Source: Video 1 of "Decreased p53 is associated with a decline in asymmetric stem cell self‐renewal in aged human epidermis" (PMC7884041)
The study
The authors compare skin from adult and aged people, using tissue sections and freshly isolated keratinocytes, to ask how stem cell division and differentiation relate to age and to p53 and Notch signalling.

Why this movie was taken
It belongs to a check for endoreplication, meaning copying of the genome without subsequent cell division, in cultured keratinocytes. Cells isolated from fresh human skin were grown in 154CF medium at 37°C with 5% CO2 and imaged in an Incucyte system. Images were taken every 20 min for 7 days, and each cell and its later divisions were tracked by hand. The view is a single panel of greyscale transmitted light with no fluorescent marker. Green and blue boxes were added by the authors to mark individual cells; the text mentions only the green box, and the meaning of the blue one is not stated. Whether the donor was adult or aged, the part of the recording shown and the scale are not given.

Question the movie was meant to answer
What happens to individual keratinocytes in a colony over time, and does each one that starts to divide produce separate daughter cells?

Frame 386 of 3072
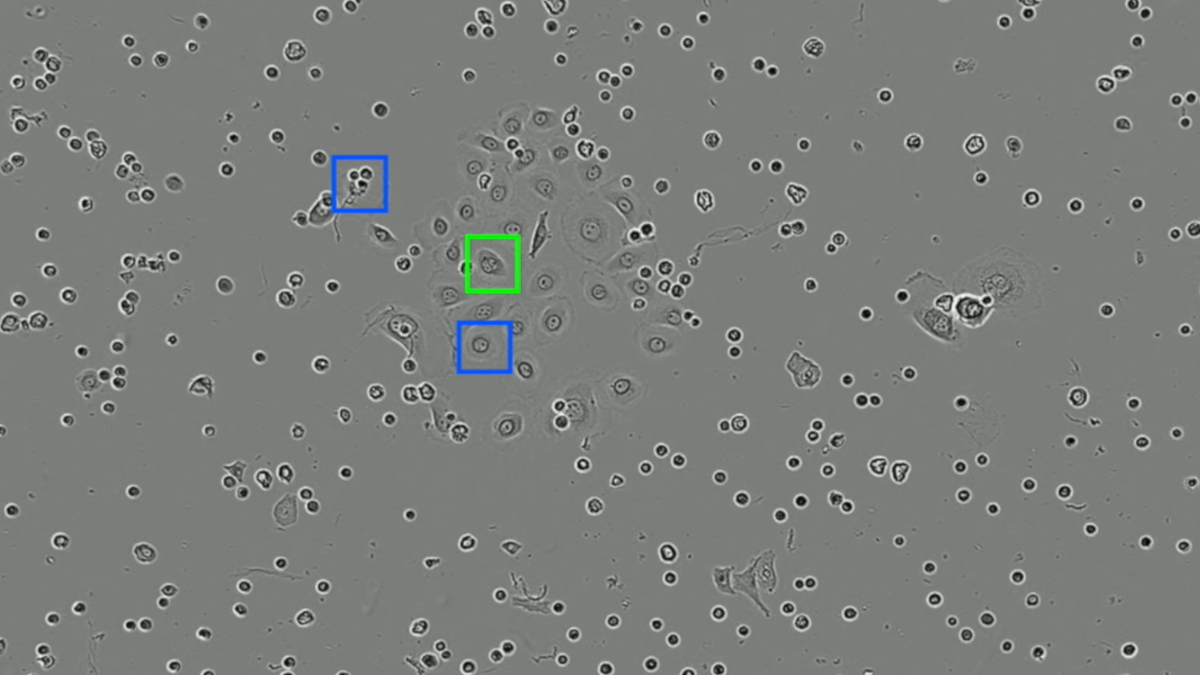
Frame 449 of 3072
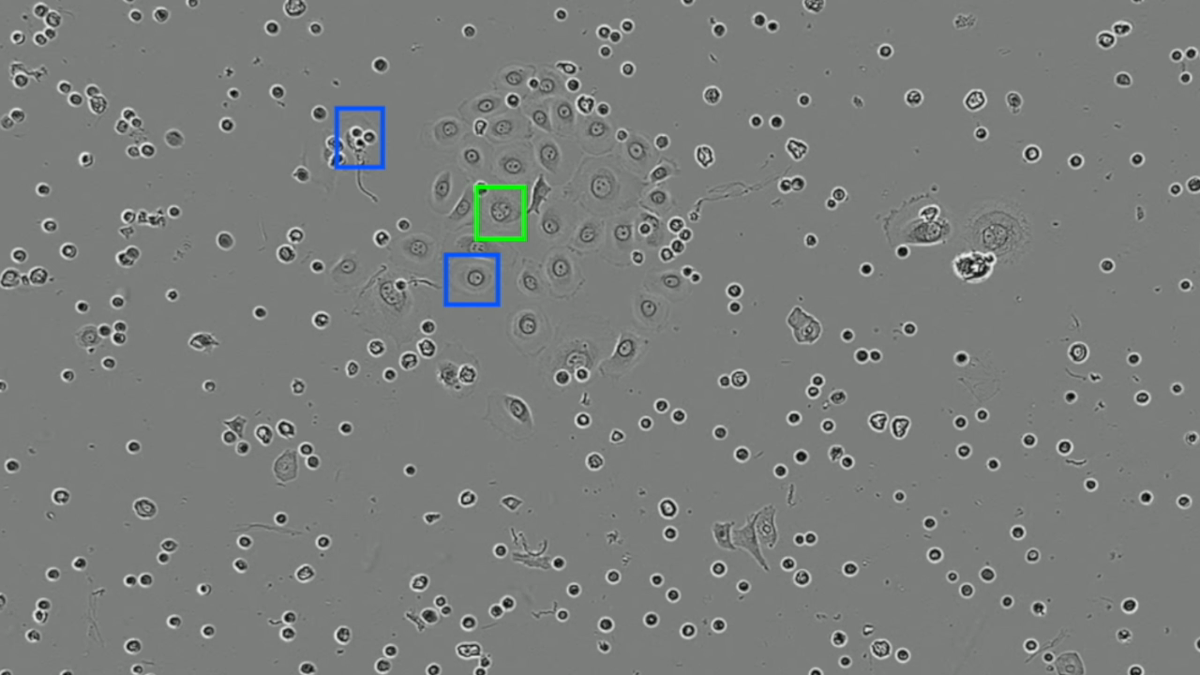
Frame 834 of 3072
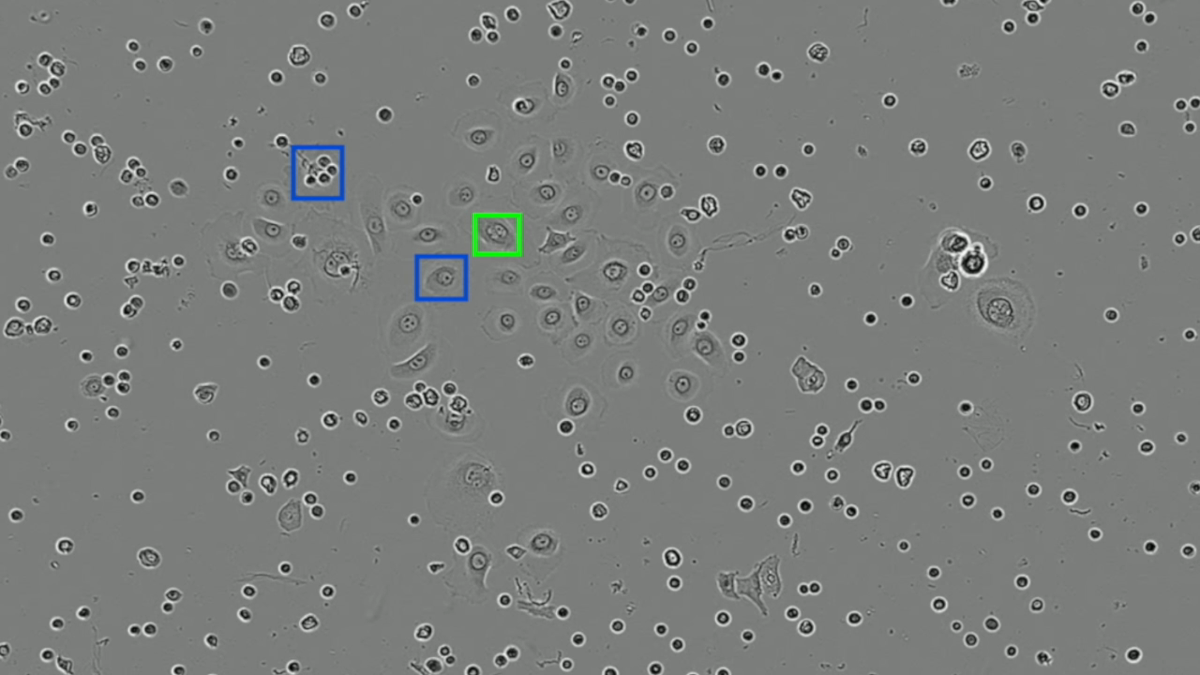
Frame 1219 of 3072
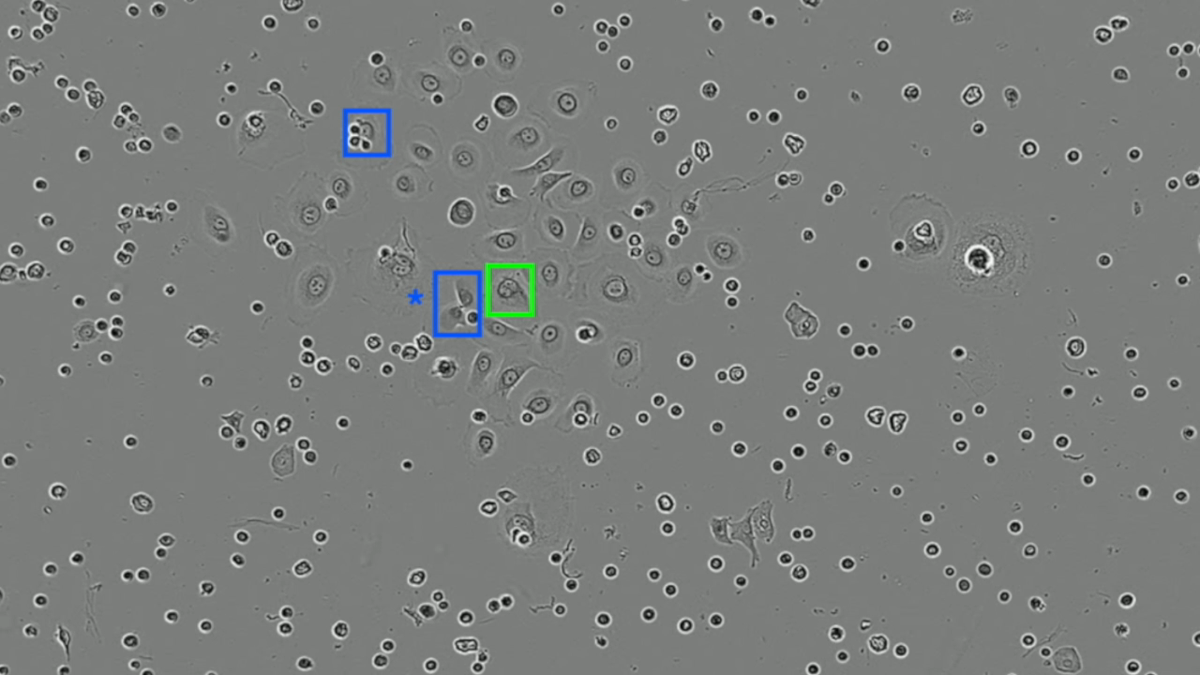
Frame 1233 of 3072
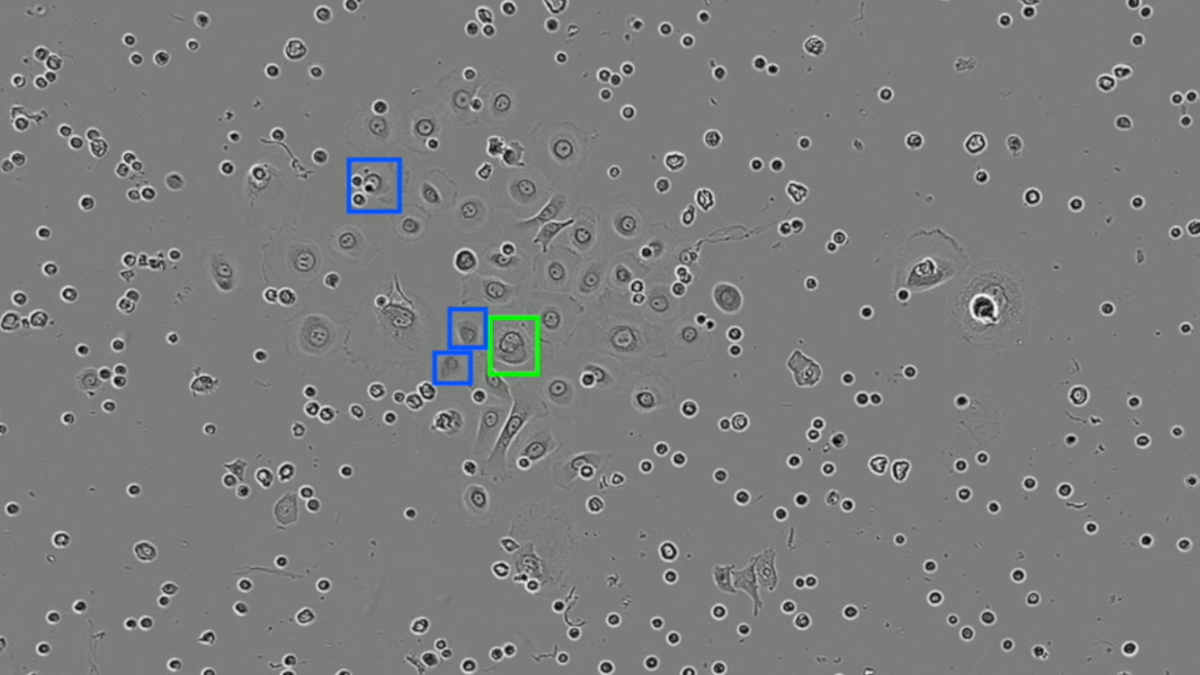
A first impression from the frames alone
Sisters of one complete division differ almost twofold in time to their next mitosis. Seen: one sister divides again at about frame 1219, the other only at about frame 2186. The notes count about 76 and 141 images, roughly 25 and 47 h if images are 20 min apart. Known: in many cultured lines, sister cell-cycle lengths are correlated. Inference: the sisters may have diverged early, through unequal inheritance of p53/p21 or Notch state, mother-cell stress or different niches. This is one pair, so chance is possible. It also weakens any claim that the green-boxed cell is arrested on the basis of a long interphase.

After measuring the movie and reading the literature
Sister skin cells redivide after unequal waits
In one of three sister pairs timed in this dish, two daughters of a human skin cell divided again after about 75 and 141 images (about 25 and 47 hours if images are 20 minutes apart), a real but single case of the uneven timing already known for such cells, with no test here of its cause.

What cannot be tested comes first. There is one movie and no marker, so neither the cause of the delay nor the phase in which it falls can be read. Only three sister pairs could be timed to both next divisions, and one of the three shows a near-twofold difference.

That difference is real. A rounded keratinocyte at the colony edge cleaves at frame 103 into two mononucleate daughters. The inner daughter is one clear cell until it cleaves at 1219; the outer cleaves at 2173 and leaves two daughters that re-spread. The clip holds 210 distinct images, so the waits are 75 and 141 images, a ratio of 1.88, or about 25 and 47 h at the stated 20 min.

The first reader's refuters were a swap or a missed division. The outer nucleus is hidden in two stretches, about frames 205-340 and 763-930. A fibre inherited from the mother stays with the cell through both, no rounding occurs, and when a neighbour rounds beside it at 403-475, two cells enter and two leave. I put a tracking error at about 5%.

It is less clear that the pair is unusual. The other pairs waited 63 and 68, and 114 and 90 images, checked with two trackers and by eye. The 141-image wait is the longest of six completed cycles. But sisters here are not demonstrably more alike than random partners: 5 of 15 possible pairings fit as closely. Three pairs cannot show either a correlation or its breakdown.

I also correct my own reading. I had measured almost no neighbours around the outer sister. By eye it had a companion in 13 of 13 sampled images from 13 to 37, though the inner sister had more. It left the colony and moved faster briefly; whether that, its load of debris, or unequal p53, p21 or Notch delayed it is untested. The slow cell divided normally.

The source paper cites the movie for the green-boxed cell only, and Fig. S5 gives endoreplication counts without cycle lengths. The nearest opened paper, from the same laboratory in 2024, reports medians of 19 and 30 h, 97% of re-divisions within 48 h, and frequent unlike daughters in the same system. What remains is one documented pair, near that 48 h line, in which both sisters divide.

A practical caution follows: one cell here waited 141 images and still divided, so a long interphase alone does not show arrest. The green-boxed cell is boxed in all 210 images, but I did not test its arrest. The deciding test is to compare sister with random pairs in full lineage trees.

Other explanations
(1) Niche. FOR: the outer sister left the colony, moved faster for about 12 images and had fewer neighbours than the inner. AGAINST: it had a companion cell in 13 of 13 sampled images from 13 to 37, so it was not isolated as I first wrote; speed soon equalised; the division came over 100 images later; n = 1. About 20% that it contributes, lowered from 35%. (2) Unequal p53/p21/Notch/Numb inheritance. FOR: the source paper finds these co-segregating in asymmetric divisions; one sister arrests while the other cycles in 14% of mitoses elsewhere. AGAINST: no marker; the slow cell divided normally. About 20%, untested. (3) Stress or damage in the mother: could act on either or both daughters; about 10%, untested. (4) Debris load: only the outer sister carried the fibre and 3-5 bodies; could slow it or just be incidental; about 10%, untested. (5) Tracking swap or missed division: about 5%; fibre tag and constant cell number speak against it, two hidden-nucleus stretches remain. (6) Splice or cadence change: under 3%; hold even throughout. The rivals overlap.

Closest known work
Nearest: PMC10935907 (opened; same group, 2024). Same: P0 human keratinocytes, 154CF, Incucyte every 20 min, lineage trees (65 colonies, 1,191 cycles), wide cycle lengths, and divisions with one dividing and one non-dividing daughter (7.2% in expanding, 31% in differentiating colonies). Differs: the passages read give no paired sister intervals; its supplementary trees and spreadsheet, which probably contain them, were not available. Left as new: one documented pair in which both sisters divide, at about 25 and 47 h. Others: PMC5364389 (opened), sister G1 lengths correlate (R=0.53) but 14% of mitoses give one arrested sister, linked to p21. PMC6299096 (opened), sister intermitotic correlation 0.73 in a colon cancer line. PMC6478688 (opened), sibling cycle outliers in MDCK attributed to asymmetric division. PMC5833898 (abstract only), ESC sister asymmetry.

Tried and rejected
Withdrawn: my statement that the outer sister was almost alone for 11 h; a check by eye showed the detector missed its companion. Withdrawn: that its nucleus is repeatedly visible from frame 595 on; a second hidden stretch lies at about 763-930. Pairs 7, 9, 14, 18, 19, 31, 38 were lost or merged onto one cell and not used. High-threshold template matching missed even known mitoses; a ring score with sorting by eye found them. Cell 30a first seemed undivided because a linked track ran to the end; it divides at image 161. The neighbour's rounding at 403-433 was considered as a hidden division of the outer sister and rejected.

